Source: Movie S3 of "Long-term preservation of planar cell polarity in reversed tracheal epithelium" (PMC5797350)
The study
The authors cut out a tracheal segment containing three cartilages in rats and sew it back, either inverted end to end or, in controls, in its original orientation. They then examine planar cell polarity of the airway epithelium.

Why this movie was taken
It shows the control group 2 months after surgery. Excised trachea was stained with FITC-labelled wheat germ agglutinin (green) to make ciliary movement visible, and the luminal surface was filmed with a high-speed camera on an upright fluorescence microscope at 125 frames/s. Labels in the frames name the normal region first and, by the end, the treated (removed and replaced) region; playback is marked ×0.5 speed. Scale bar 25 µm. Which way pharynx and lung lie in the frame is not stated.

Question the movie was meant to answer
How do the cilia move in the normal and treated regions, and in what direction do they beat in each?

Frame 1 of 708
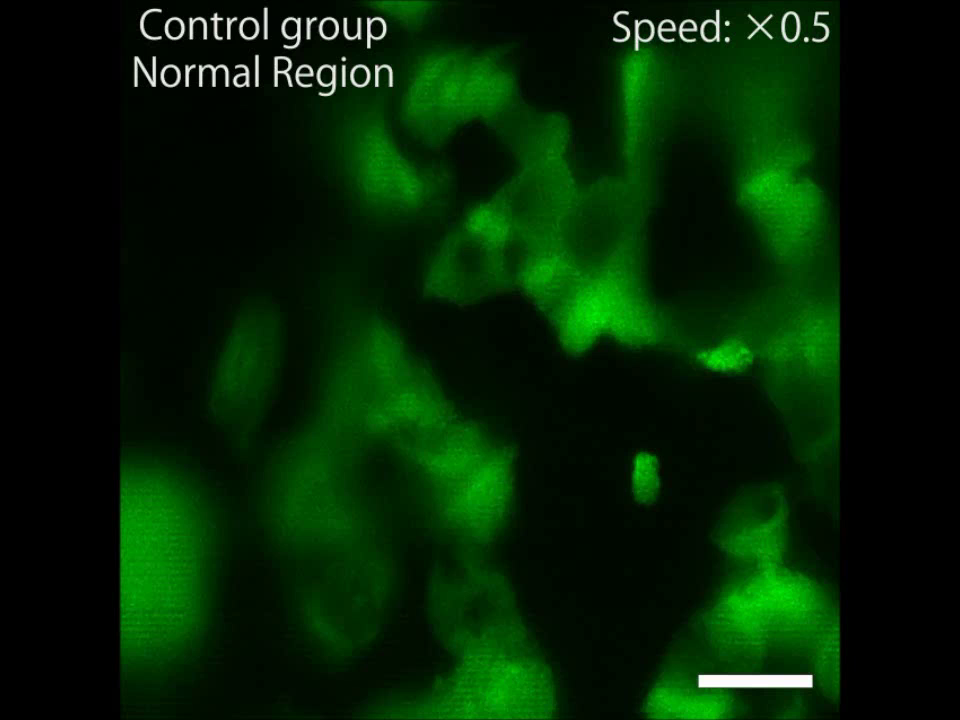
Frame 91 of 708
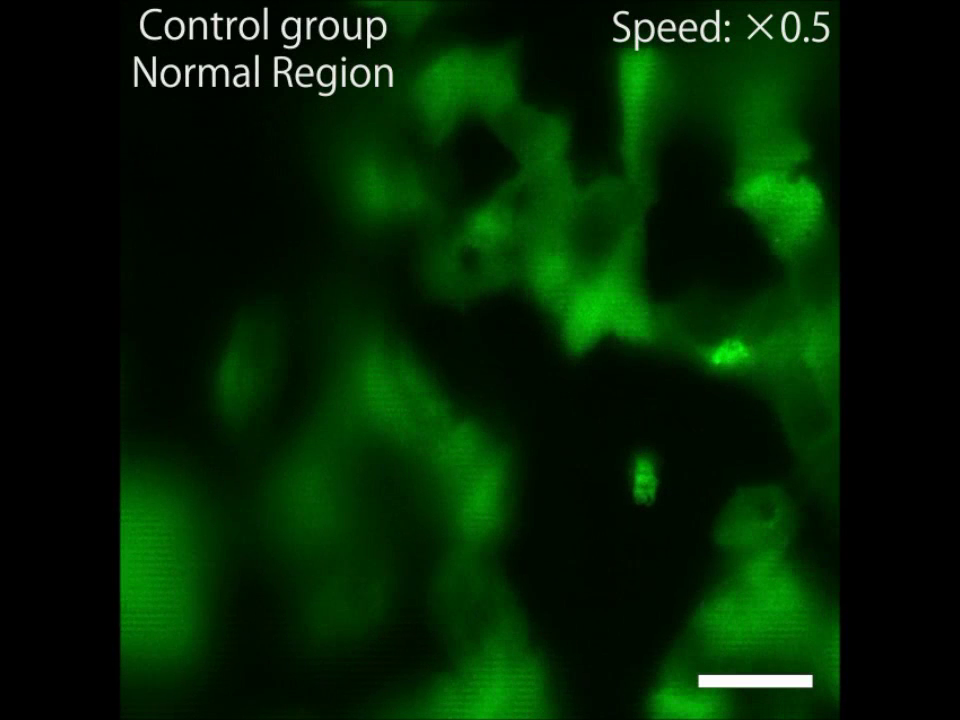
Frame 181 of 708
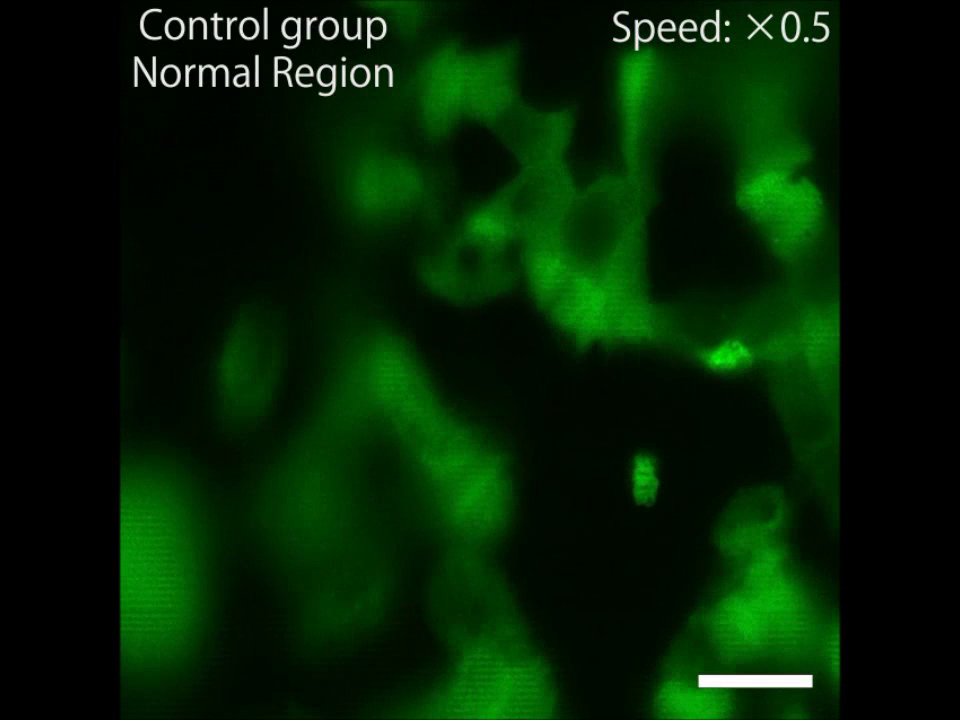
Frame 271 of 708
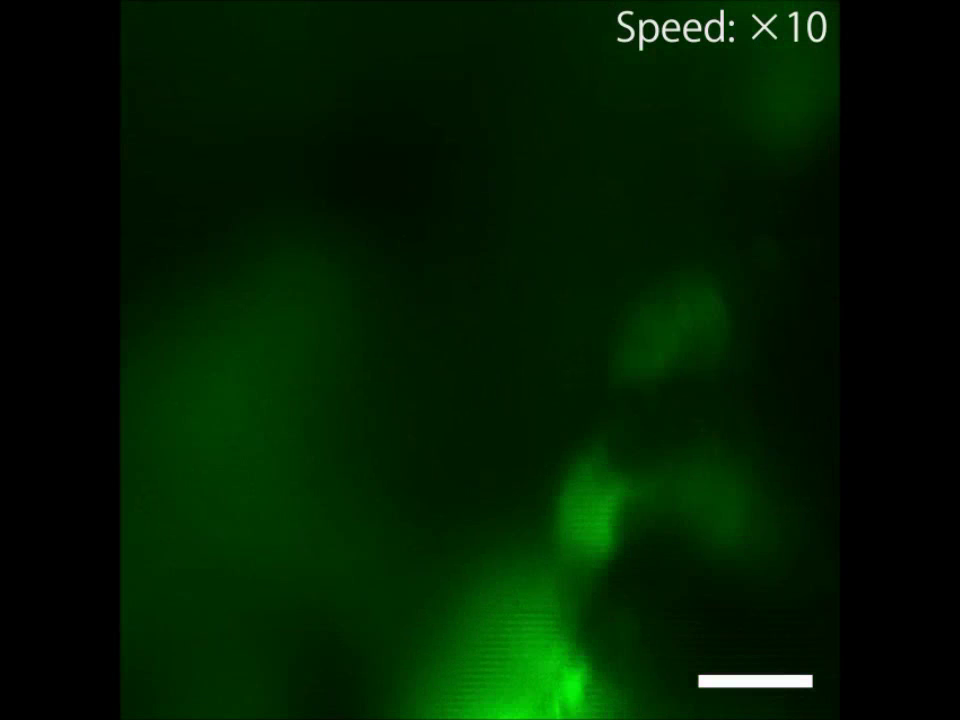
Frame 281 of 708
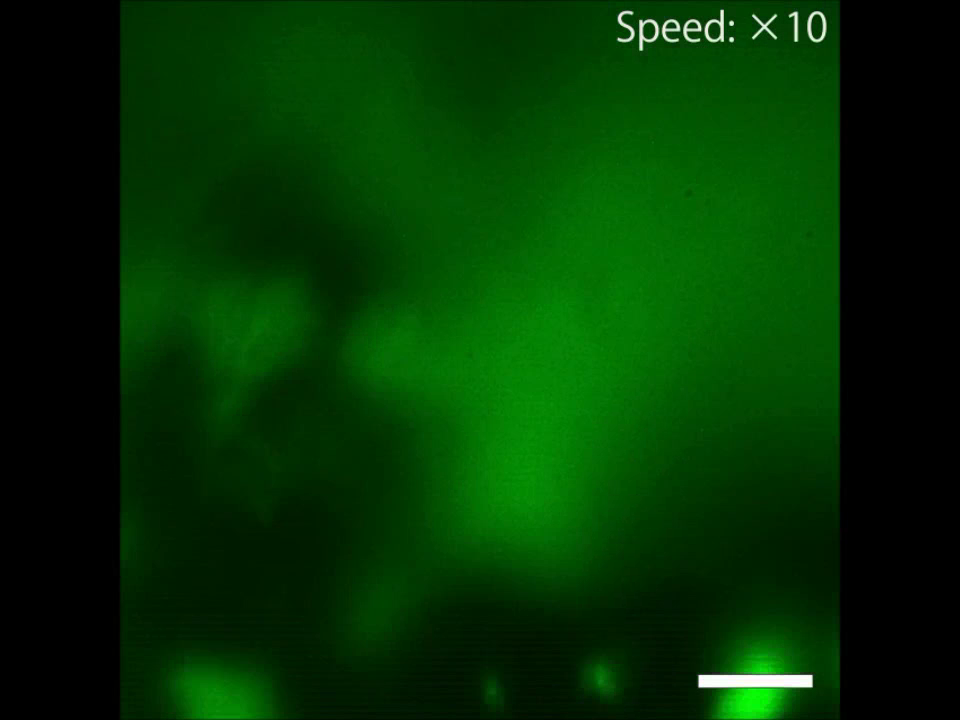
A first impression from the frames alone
Brightening wave and probable effective stroke point opposite ways in both regions, suggesting antiplectic metachrony that survives excision and replanting. Seen: beat-rate brightening crosses most tufts toward their fringed side in both regions. In the replaced branch the margin creeps out 4-5 µm and withdraws faster; the normal tuft shows this weakly. Known: in airway cilia the effective stroke is generally the shorter phase. Inference: the fast withdrawal is the effective stroke, so the wave runs against it. Earlier notes record bead transport opposite to the wave in the companion recordings, turning round together with it after inversion. Metachrony may therefore be fixed by stroke polarity within each cell.

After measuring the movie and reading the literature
Cilia phase waves run against airway transport
In four filmed regions of rat windpipe, brightness ripples cross most patches of beating cilia in the direction opposite to the one in which beads travel in companion movies, and in the one backwards-sewn segment filmed both directions are turned round.

Three tests this claim needs cannot be run here: beads and cilia in one field, single cilia traced to show which stroke pushes, and a second frame rate for the inversion clip.

Airway cilia push with a quick effective stroke and return with a slower recovery stroke. Neighbours slightly out of step make a ripple that runs with the push (symplectic) or against it (antiplectic). The first reader proposed antiplectic ripples in both control regions.

With fewer than three decoded frames per beat, sampling could reverse a wave. The same control footage exists at another frame rate in MOESM4, and the beat peaks match an unaliased signal. Interpolation adds support, more in the normal than in the treated region.

The ripple goes down the frame in 27 of 31 vertical runs in the normal region and 18 of 25 in the treated region; all 23 runs with a lag over a third of a cycle go down, and shuffled frames gave none that large. Tiles agree (80% of 46, 80% of 44), although a treated shuffle once matched the tile count.

The extent is modest. The usual lag is a quarter cycle over 15-20 µm, and only 6 of 104 runs in the four regions exceed two thirds of a cycle. The two named tufts are the long cases, 0.8-1 cycle over 31-32 µm, with edges moving only 2.9-4.5 µm. There, mere leaning of the same cilia is a poor explanation; elsewhere the slow recovery sweep remains a serious rival.

Slow-out, fast-in edge motion is firm in one tuft, marginal in another and absent in a third; none of 14 treated lower margins was individually significant. That the fast return is the effective stroke is inferred. It agrees with beads going up in both control regions and with the paper's pharyngeal power strokes and basal feet, if pharynx is up.

In the inversion group the ripple goes down in the normal region (18 of 23 runs) and up in the inverted segment (22 of 25), while beads go up and down respectively. Ripple and beads thus oppose in four of four regions, but from separate recordings, with noisy bead links and possible aliasing in the inversion clip.

The paper reports preserved stroke and transport direction but never mentions metachrony. The nearest paper opened, PMC8827335, found waves running with transport in six other species. What is left as new is a rat example of opposite sign and its reversal in one inverted segment. Whether cell polarity fixes the wave is untested: coupling by fluid inside an intact patch predicts the same.

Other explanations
1. The brightening is the recovery stroke itself: cilia sweep slowly in focus and return out of focus, about 30-35%. For: same direction as the slow edge creep, flips with inversion, and the usual lag (about a quarter cycle per 15-20 um) is short of a full wave. Against: the 0.8-1 cycle lag over 31-32 um in two tufts, and synchronous swinging should leave interior phase flat.
2. Temporal aliasing: under 5% in the control clips (two frame rates; a check is weaker support, especially in treated); about 10-15% in the inversion clip, where apparent 7 Hz could be 18 Hz.
3. Focus or tissue tilt producing lag: about 5%; does not predict reversal with the beads.
4. Drift, noise or splice: unlikely; shuffles gave no lags over 0.33 cycle in either control region, and time reversal flips the result.
5. Truly symplectic waves with cilia and bead strips mounted oppositely in both groups: about 5%.

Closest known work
PMC8827335 (opened) is nearest: in cow, pig, sheep, rabbit, turkey and ostrich trachea the wave runs WITH transport (symplectic), 107-398 um/s, disputing 'the generally accepted picture of antiplectic or antilaeoplectic metachronism'. Same: wave compared with transport, similar speed. Different: opposite sign, no rat, no inversion, wave and transport measured together, which is better than here.
PMC7468155 (opened, passages): FITC-WGA imaging of airway cilia; infers metachrony; no wave direction in the passages read.
PMC9680496 (opened, passages): review; wave direction varies among organs and its regulation is an open question.
PMC11444503 (opened by keyword only; no match): abstract describes metachrony along the airway axis in human and ferret.
PMC5797350 (source): inversion preserves stroke and transport direction.
Left as new: a rat example of wave against transport, and its reversal in one inverted segment. Searches 33-35 and 39 found no such report.

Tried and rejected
A 25 fps master with every sixth frame repeated, as in the bead files, did not fit frame matching; time offsets were estimated by interpolation instead. Treated wave direction from the MOESM4 lattice alone was useless (R 0.0, near Nyquist). Folded bins were uneven in treated tufts; no long-band margin claim. Tile survey of edge asymmetry: weak; inverted segment slower down in only 8/20 lower and 6/23 upper margins, as a flip predicts, but few are significant (4 and 1). 'Nearly a full cycle' as a general statement was rejected: over 0.67 cycle in 6 of 104 runs. A check failed with a script error.

